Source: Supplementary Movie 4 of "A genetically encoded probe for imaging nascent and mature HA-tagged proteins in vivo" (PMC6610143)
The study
The authors built an anti-HA single-chain antibody fragment, the "HA frankenbody", that can be expressed inside living cells fused to a fluorescent protein, and tested it in several imaging applications.

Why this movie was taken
It is a drug test in a living human U2OS cell that was bead loaded with the probe, a reporter plasmid and an mRNA-labelling protein. The reporter (smHA-KDM5B-MS2) encodes a tag of 10 HA epitopes at the N-terminus of the nuclear protein KDM5B, with 24 MS2 stem loops in the mRNA's 3' UTR. Green: frankenbody-GFP, which binds HA epitopes. Magenta: MCP-HaloTag with JF646 dye, which binds the MS2 loops and so marks reporter mRNA. The translation inhibitor puromycin (0.1 mg/mL) was added at 1 min 40 s, right before frame 11. Single merged panel; 13 z planes (0.5 µm steps) were taken per time point, one time point every 10 s, 30 frames, clock 0 to 4 min 50 s. Field 46.15 × 43.03 µm; scale bar 10 µm.

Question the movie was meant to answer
How do the green and magenta signals each behave before and after puromycin is added, and if either changes, when and where?

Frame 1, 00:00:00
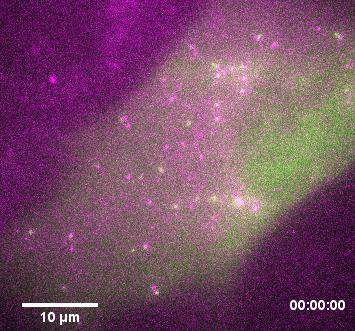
This U2OS cell is translating a reporter mRNA, and the two probes separate the message from its product. MCP-HaloTag binds the MS2 loops in the 3' UTR and marks each mRNA whether or not it is being read. The ten HA epitopes lie at the N-terminus of KDM5B, so they leave the ribosome early and frankenbody can bind them while the rest of this long protein is still being made. Several ribosomes on one mRNA therefore concentrate frankenbody into a spot beside the MCP signal.

Before drug, many MCP spots are scattered through the cytoplasm. About half of the clear ones, including the brightest cluster beside the large frankenbody-rich region, carry frankenbody too, consistent with active polysomes. The rest show little or none and are probably untranslated or below detection. Slight offsets within pairs could reflect movement between exposures or the physical size of the polysome. The broad frankenbody-rich region is probably the nucleus, where finished HA-KDM5B would carry bound probe; unbound probe adds the cytoplasmic haze.

Puromycin mimics the end of a charged tRNA, is joined to the growing chain and releases it prematurely. If the frankenbody spots are nascent chains, they should disperse while the MCP spots remain. A single frame cannot yet distinguish them from HA-protein aggregates.

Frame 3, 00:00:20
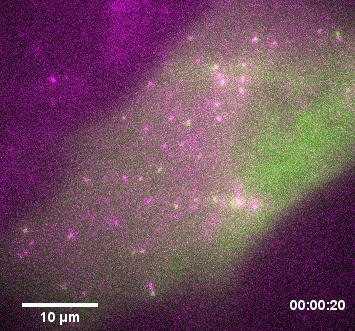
Translation appears to be in steady state before the drug, with no overall gain or loss of frankenbody spots over these 20 s. That fits a long reporter: at elongation rates measured by live single-mRNA imaging (3 to 13 amino acids per second; PMC6816579), a ribosome needs minutes to finish KDM5B, so each polysome should keep its nascent chains over this interval.

Several frankenbody-bearing spots in the mid-cytoplasm barely move, while many MCP-only spots cannot be matched confidently between time points, so those mRNAs probably diffuse faster. Ribosome load or tethering could slow translating mRNAs, but some MCP-only spots also stay put. Near the lower cell edge, two mRNAs lie side by side and only one clearly carries frankenbody. That frankenbody moves by about half a micrometre together with the MCP signal of its own mRNA, which favours a physical link over chance overlap.

The cluster beside the probable nucleus persists, as does the nuclear frankenbody signal. Stable HA aggregates could also persist, so puromycin sensitivity remains the key test.

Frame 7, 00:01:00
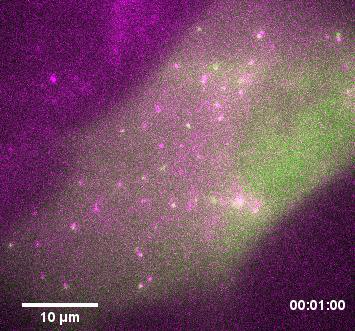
Translation is still running undisturbed a minute into the movie. At least four frankenbody-bearing spots in the mid-cytoplasm can be followed throughout, each ending within about half a micrometre of where it began. They neither fade nor burst, as expected if ribosomes keep loading while others finish, so each polysome's nascent-chain load stays roughly constant.

Many MCP-only mRNAs change place between time points, but at least one holds its position as tightly as the polysomes, so low mobility alone does not mark translation.

The two lower-edge mRNAs drift one to two micrometres apart, and the frankenbody stays with the MCP signal of only one of them, so translation differs between close neighbours. The mRNA at the cell's far upper end also keeps its frankenbody beside its MCP throughout, again as expected for linked signals.

A few spots are dominated by frankenbody, with MCP that is dim but usually still above background. They are probably polysomes on weakly labelled or slightly out-of-focus mRNAs, although HA-protein clusters are not excluded; they will be useful to watch once puromycin arrives.

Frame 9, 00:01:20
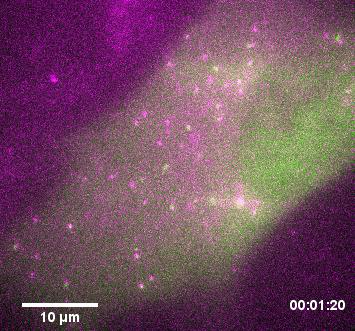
Translation shows no net change over these 20 s, so the pre-drug baseline holds just before puromycin. The mid-cytoplasm frankenbody spots persist almost in place. The pair at the cell's far upper end also stays adjacent, although its MCP part shifts slightly relative to the frankenbody, as expected for a flexible polysome or for movement between exposures.

Polysomes are not all immobile: a frankenbody-bearing mRNA near the cell's left end drifts by roughly half a micrometre and keeps its signal, so motion alone does not strip off nascent chains. MCP-only mRNAs still rearrange more, consistent with freer diffusion.

The two lower-edge mRNAs come together by 1:10, then lie about 1.7 µm apart again at 1:20. This supports two separate particles, perhaps sharing a confined patch of cytoplasm, though a loose tether is possible.

The mostly-frankenbody spots also persist, so polysomes and HA-protein clusters remain unresolved without the drug.

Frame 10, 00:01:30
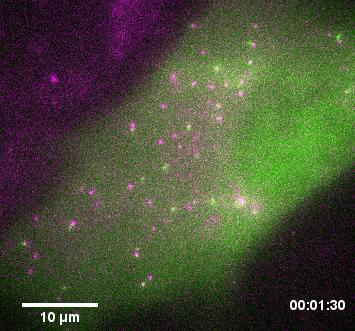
Translation continues at this last time point before puromycin. The persistent mid-cytoplasm polysomes still hold frankenbody almost in place at the level they had at the start, and the cluster beside the probable nucleus remains bright in both probes. Because MCP and frankenbody stay together here, whatever separates them later cannot simply be an ongoing loss already under way.

The cell looks richer in frankenbody, but frankenbody in the nucleus and cytoplasm has not changed. What falls is the diffuse MCP haze, by a similar amount inside and outside the cell, while individual mRNAs stay as bright. An imaging or display offset is therefore more likely than a burst of HA-protein synthesis, import or MCP loss, and MCP haze is unreliable across this step; discrete spots are the safer measure.

The frankenbody-bearing mRNA near the cell's left end probably moves a little over a micrometre and remains labelled, again showing that polysomes can travel without losing nascent chains. The two lower-edge mRNAs draw slightly closer but stay separate. Many MCP-only mRNAs again cannot be matched confidently.

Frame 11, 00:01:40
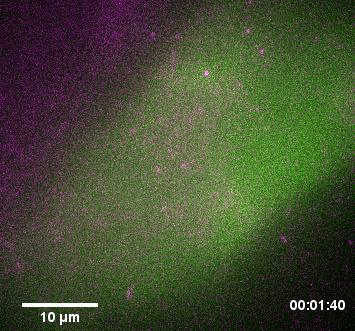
Translation cannot be read at this time point, the first labelled as after puromycin. The frankenbody spots in the mid-cytoplasm are gone, but so are nearly all the MCP spots and the bright cluster of both probes beside the nucleus. Puromycin should release nascent chains and leave the mRNAs in place, so losing both together within 10 s is not its expected signature. Destruction of the mRNAs that fast is also unlikely.

The nuclear and cell borders soften too, and a few MCP spots appear at new positions, including beyond the lower cell edge. Adding the drug therefore probably shifted focus, so different heights are now sampled. The brightest remaining MCP spot, in the upper cytoplasm, lacks a distinct frankenbody partner, but it cannot be matched to an earlier mRNA, so it does not show chain release.

Frankenbody stays enriched in the nucleus, as expected if finished HA-KDM5B is unaffected by the drug. The test is whether MCP spots return without frankenbody once focus recovers.

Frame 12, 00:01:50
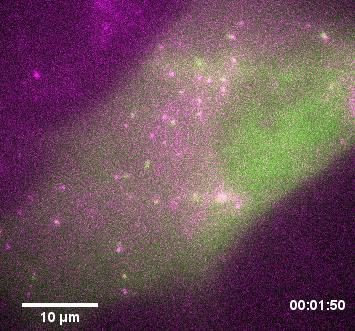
Most translating mRNAs still carry their nascent chains 10 s after the first post-drug time point, so puromycin has released few of them yet. MCP spots are back across the cytoplasm with frankenbody on about 60% of the clear ones, as before the drug. The field has moved by about 2.3 µm, and an MCP-bright spot outside the cell moved with it, so this is the stage and not the cell. Once that is allowed for, the persistent polysomes sit at their former places with about 90% of their earlier frankenbody, in the mid-cytoplasm, near the upper edge, at the far upper end and beside the nuclear-side cluster, which is bright in both probes. Rebuilding polysomes on a long message at the same sites within 10 s is implausible, especially with the drug present, so this supports the earlier reading that the blank at 1:40 was lost focus.

Puromycin must still mix, enter the cell and join each growing chain, which probably explains the delay. The MCP haze has risen inside and outside the cell, so its level cannot report release. Whether these frankenbody spots now fade while MCP stays is the test.

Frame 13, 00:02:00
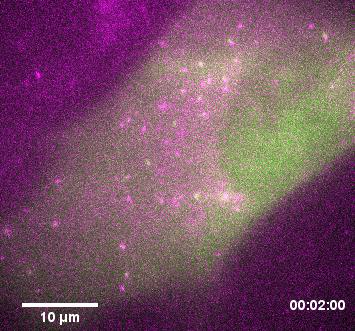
Nascent-chain release is starting about 20 s after puromycin, but it is far from complete. Polysomes that had stayed in place keep on average about 80% of their earlier frankenbody, and only about 40% of the clear MCP spots still carry it, down from about 60%. Several mid-cytoplasm frankenbody spots weaken without moving, and another small one near the nuclear-side cluster is no longer distinct. Many mRNAs still show clear MCP signal across the cytoplasm, including those near the lower cell edge, one of which keeps its MCP while its frankenbody weakens. Losing frankenbody while keeping MCP is the expected direction if puromycin is freeing tagged chains, which would carry bound probe away as they diffuse.

Nuclear frankenbody is unchanged from 1:50, so general dimming does not explain the fading. Release is uneven: frankenbody remains on particles near the upper edge and far upper end, and neither the spot beside the cluster nor the cluster itself has weakened. Different ribosome loads, uneven drug action or some drug-resistant HA-protein clusters could explain this. A single 10 s step is still close to normal fluctuation, so continued fading would be firmer evidence.

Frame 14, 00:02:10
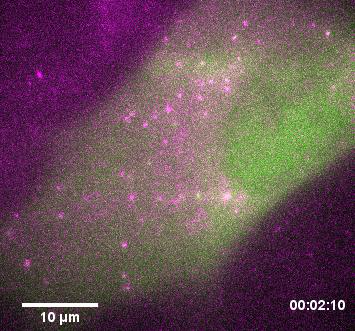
Puromycin is freeing more nascent chains, about 30 s after it was added. On average about 65% of the earlier frankenbody remains on polysomes that had stayed in place. The mid-cytoplasm spots are the most depleted, three of them down to roughly 40 to 60%, and they are now hard to tell from the haze. Meanwhile many mRNAs stay sharp in MCP, including those in the upper cytoplasm and near the lower edge, as expected if tagged chains leave and the messages stay. One lower-edge mRNA shows both sides at once: its MCP is undiminished while its frankenbody has dropped by about a third since 1:50.

Nuclear frankenbody is essentially unchanged although the MCP haze has fallen, so general dimming does not explain the fading spots.

Release remains uneven. The spot beside the nuclear-side cluster still has its full frankenbody, the cluster has lost little, and the particles near the upper edge and at the far upper end keep most of theirs. Fading of the frankenbody-dominated mid-cytoplasm spots argues against stable HA aggregates, although their mRNAs are faint or unclear at those sites.

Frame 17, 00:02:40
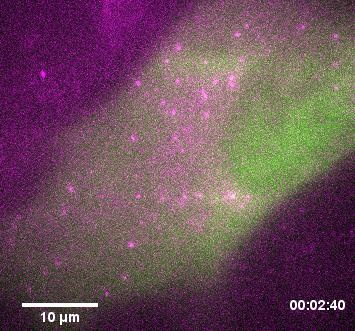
Puromycin strips most nascent chains from the polysomes during this half-minute. Frankenbody on the persistent polysomes falls from about 65% of its pre-drug level at 2:10 to about 40% at 2:20, so half is lost roughly 35 to 40 s after drug addition, and about a quarter remains at 2:40. The clearest case is an mRNA toward the lower edge: it is frankenbody-positive before the drug and largely loses that signal by 2:20, yet its MCP stays just as bright in the same place. That is the expected signature of an mRNA outlasting its released chains, and several upper-cytoplasm mRNAs behave the same way. The particle at the far upper end loses its frankenbody abruptly between 2:10 and 2:20; the one near the upper edge fades more gradually; the spot beside the nuclear-side cluster still holds about half.

MCP spots remain numerous and sharp, so neither mRNA destruction nor lost focus explains the loss. Nuclear frankenbody is steady, arguing against bleaching and fitting finished HA-KDM5B being insensitive to the drug. In other SunTag-reporter cells, puromycin likewise dispersed nascent-chain spots within minutes (PMC7490010).

The cluster is the slowest site and still holds most of its frankenbody.

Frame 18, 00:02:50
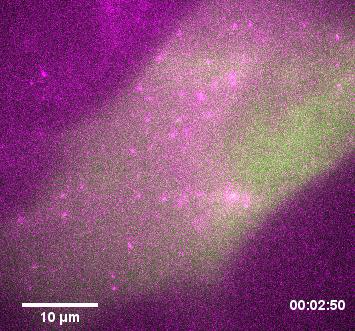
Nascent-chain release is essentially complete about 70 s after puromycin: the quarter of frankenbody left on the persistent polysomes at 2:40 drops to near background, including on the spot beside the nuclear-side cluster. The mRNAs remain visible as MCP spots across the cytoplasm. Three at the cell's far upper end stay within about half a micrometre of their earlier positions, and others in the upper cytoplasm and near the lower edge also persist, so these messages outlast their nascent chains. Any ribosome starting anew would probably lose its chain to puromycin before many HA epitopes emerged, although 10 s is too short to show that reloading is blocked.

The nucleus looks poorer in frankenbody only because MCP haze has risen inside and outside the cell; nuclear frankenbody itself is unchanged. A display or imaging change is therefore likelier than new mRNA appearing, and finished HA-KDM5B is not being lost. The cluster beside the nucleus persists, still with some frankenbody above the surrounding haze, so it remains the slowest site to clear.

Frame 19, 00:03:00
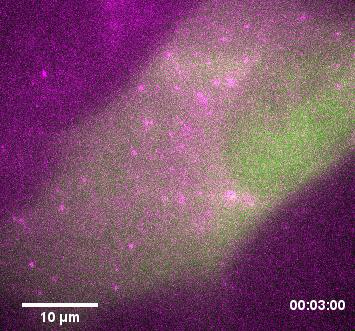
Translation remains shut off about 80 s after puromycin. No discrete frankenbody spot has reformed, while many mRNAs persist as MCP spots. Three at the cell's far upper end, one in the upper cytoplasm and at least one near the lower edge stay within about half a micrometre of their 2:50 positions. The lower-edge and upper-cytoplasm ones carried frankenbody before the drug, so low mobility does not require a visible load of nascent chains, although these mRNAs may keep empty ribosomes or be tethered some other way.

In the upper cytoplasm, one elongated MCP patch becomes compact and its neighbour more elongated. Motion of mRNAs lying close together could explain both, so this need not mean clustering or decay.

The cluster beside the nucleus keeps its main body, but its smaller part is more diffuse in MCP. Its frankenbody is still above the surrounding haze but clearly lower than before the drug. Nuclear frankenbody is unchanged as MCP haze falls inside and outside the cell, which supports reading the 2:50 shift as imaging or display rather than loss of HA-KDM5B.

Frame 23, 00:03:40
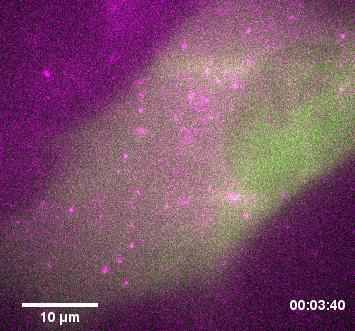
Translation remains shut off two minutes after puromycin. The last residual frankenbody cleared from the polysomes by 2:50, and no discrete spot has clearly reformed since, which is a better test than the earlier 10 s step. Fast ribosomes starting anew could probably have made several HA epitopes in that time, so the absence fits continued chain termination, although slow or single-ribosome translation could go undetected.

The mRNAs themselves persist. One toward the lower edge keeps its place and MCP signal throughout, and three at the far upper end finish within about 0.6 µm of where they began. Others rearrange, with several MCP spots gathering near the lower edge by 3:30 to 3:40. Diffusion from elsewhere or other depths probably explains these arrivals better than new transcription.

Beside the nucleus, the cluster has now followed the polysomes, only more slowly: its frankenbody sinks almost to the level of the surrounding haze by 3:30, while the MCP of its main body remains. This suggests that much of its frankenbody was on puromycin-sensitive chains. A compact MCP spot now lies farther toward the cell edge, possibly the cluster's former smaller part. Nuclear frankenbody persists, consistent with finished HA-KDM5B being spared.

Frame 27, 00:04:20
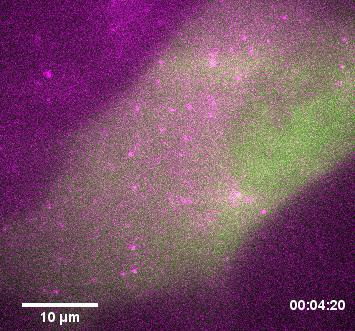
Translation stays shut off through 2 min 40 s after puromycin. No lasting frankenbody spot reforms on any mRNA in these 40 s, which extends the evidence that new chains are ended before they accumulate enough HA epitopes to detect.

The mRNAs persist and keep moving. One toward the lower edge holds its place within about 0.3 µm, and the three at the far upper end remain nearby. By contrast, the compact MCP spot between the cluster and the cell edge probably moves about 2 µm to the margin by 4:00, then stays there. Diffusion followed by confinement at the edge could explain this, though motor-driven transport is possible. In the upper cytoplasm, three neighbouring MCP spots at 4:10 become an elongated patch by 4:20, probably close mRNAs shifting rather than fusing.

The nuclear-side cluster again shows a smaller part next to its main body, which weakens my suggestion that the edge-bound spot had detached from it. Nuclear frankenbody persists, again fitting finished HA-KDM5B being spared.

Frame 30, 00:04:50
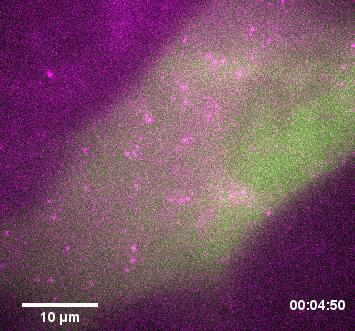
Translation remains shut off to the end of the movie, 3 min 10 s after puromycin: no lasting frankenbody spot reforms, although the clear MCP spots are about as many as before the drug. Nascent-chain frankenbody was steady before the drug, half gone about 35 to 40 s after it and at background by about 70 s, so those spots were mainly polysomes rather than stable HA aggregates.

The elongated MCP patch in the upper cytoplasm separates into distinct spots from 4:30, supporting overlap of neighbouring mRNAs rather than fusion. Toward the lower edge, one mRNA that carried nascent chains before the drug holds its place, with MCP undiminished, while a neighbour probably shifts about 1.3 µm toward it by 4:30, then stays. The spot at the cell margin drifts only about half a micrometre, which fits confinement there.

The nuclear-side cluster looks weaker and more diffuse in MCP by 4:50, through loosening or a change of depth; its frankenbody barely stands out from the surrounding haze. The nucleus keeps its frankenbody at the pre-drug level, consistent with finished HA-KDM5B being spared.

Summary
This U2OS cell translates reporter mRNAs whose product is tagged early. MCP marks each mRNA through its 3' UTR loops, while frankenbody binds HA epitopes on chains still held by ribosomes. From 0:00 to 1:30, translation looked steady: numerous mRNAs lay in the cytoplasm, and 54 to 65% of the clear ones carried frankenbody, several of them staying almost in place. At 1:40, when puromycin went in, both probes' spots blurred together, probably through lost focus. They returned at 1:50 with the field shifted by about 2.3 µm; a spot outside the cell moved too, so the stage had moved, and polysomes reappeared at the same sites. Puromycin joins to growing chains and releases them. Frankenbody on ten persistent polysomes duly fell to about 80% at 2:00, 65% at 2:10, 40% at 2:20 and 25% at 2:40, and to background by 2:50. The mRNAs remained as MCP spots in similar numbers and kept rearranging to 4:50, without lasting frankenbody recovery. The nucleus (identity inferred) kept its frankenbody, fitting finished HA-KDM5B, which puromycin should not affect. MCP haze varied field-wide, so the evidence rests on discrete spots.

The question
Before the drug (0:00–1:30), frankenbody spots persist, nearly all with at least dim MCP. Afterwards, cytoplasmic frankenbody spots fade from about 2:00, are half gone 35 to 40 s after puromycin and are gone by about 70 s; 3:00 and 4:50 show no clear return. The nuclear-side cluster loses its frankenbody more slowly, nearly reaching the haze by 3:30. MCP spots persist and move, without an evident drug-linked loss; one lower-edge mRNA keeps full MCP from start to end while its frankenbody goes. Nuclear frankenbody is steady. The movie answers clearly for discrete spots: frankenbody is lost while mRNAs remain, as expected if the spots were nascent chains. It answers only partly for exact onset, because 1:40 is unreadable. This cell has no vehicle control, but in the paper's untreated movie frankenbody spots persist for almost ten minutes, which argues against bleaching.

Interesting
First, translating mRNAs move less before the drug: about 60% of frankenbody-bearing MCP spots have a match within 0.4 µm after 10 s, against about a quarter of MCP-only spots and 4% by chance. Ribosome load or ER attachment could restrain them. Other work also found ribosome-bound mRNAs slower and puromycin increasing mobility (reviewed in PMC12133301), yet some mRNAs here stay put after release. Confidence is moderate for the difference, low for its cause. Faster tracking of the same mRNAs through puromycin, with an ER marker, would test this.

Second, polysomes clear unevenly: some mid-cytoplasm sites are down by half at 2:10, while the far upper end and the spot beside the cluster are nearly intact (2:10). Ribosome load or local drug access may differ; each trace is noisy, so confidence is low to moderate. Faster imaging calibrated to single chains would help.

Third, the cluster beside the nucleus clears last, over about 2:20 to 3:30, and keeps its MCP until it weakens near the end (4:50). It may be a local translation site or an mRNA-rich granule with trapped chains. That it is puromycin-sensitive is fairly likely; its identity is very uncertain. Granule markers, FISH for mRNA and plasmid DNA, and cycloheximide or harringtonine treatment would help.

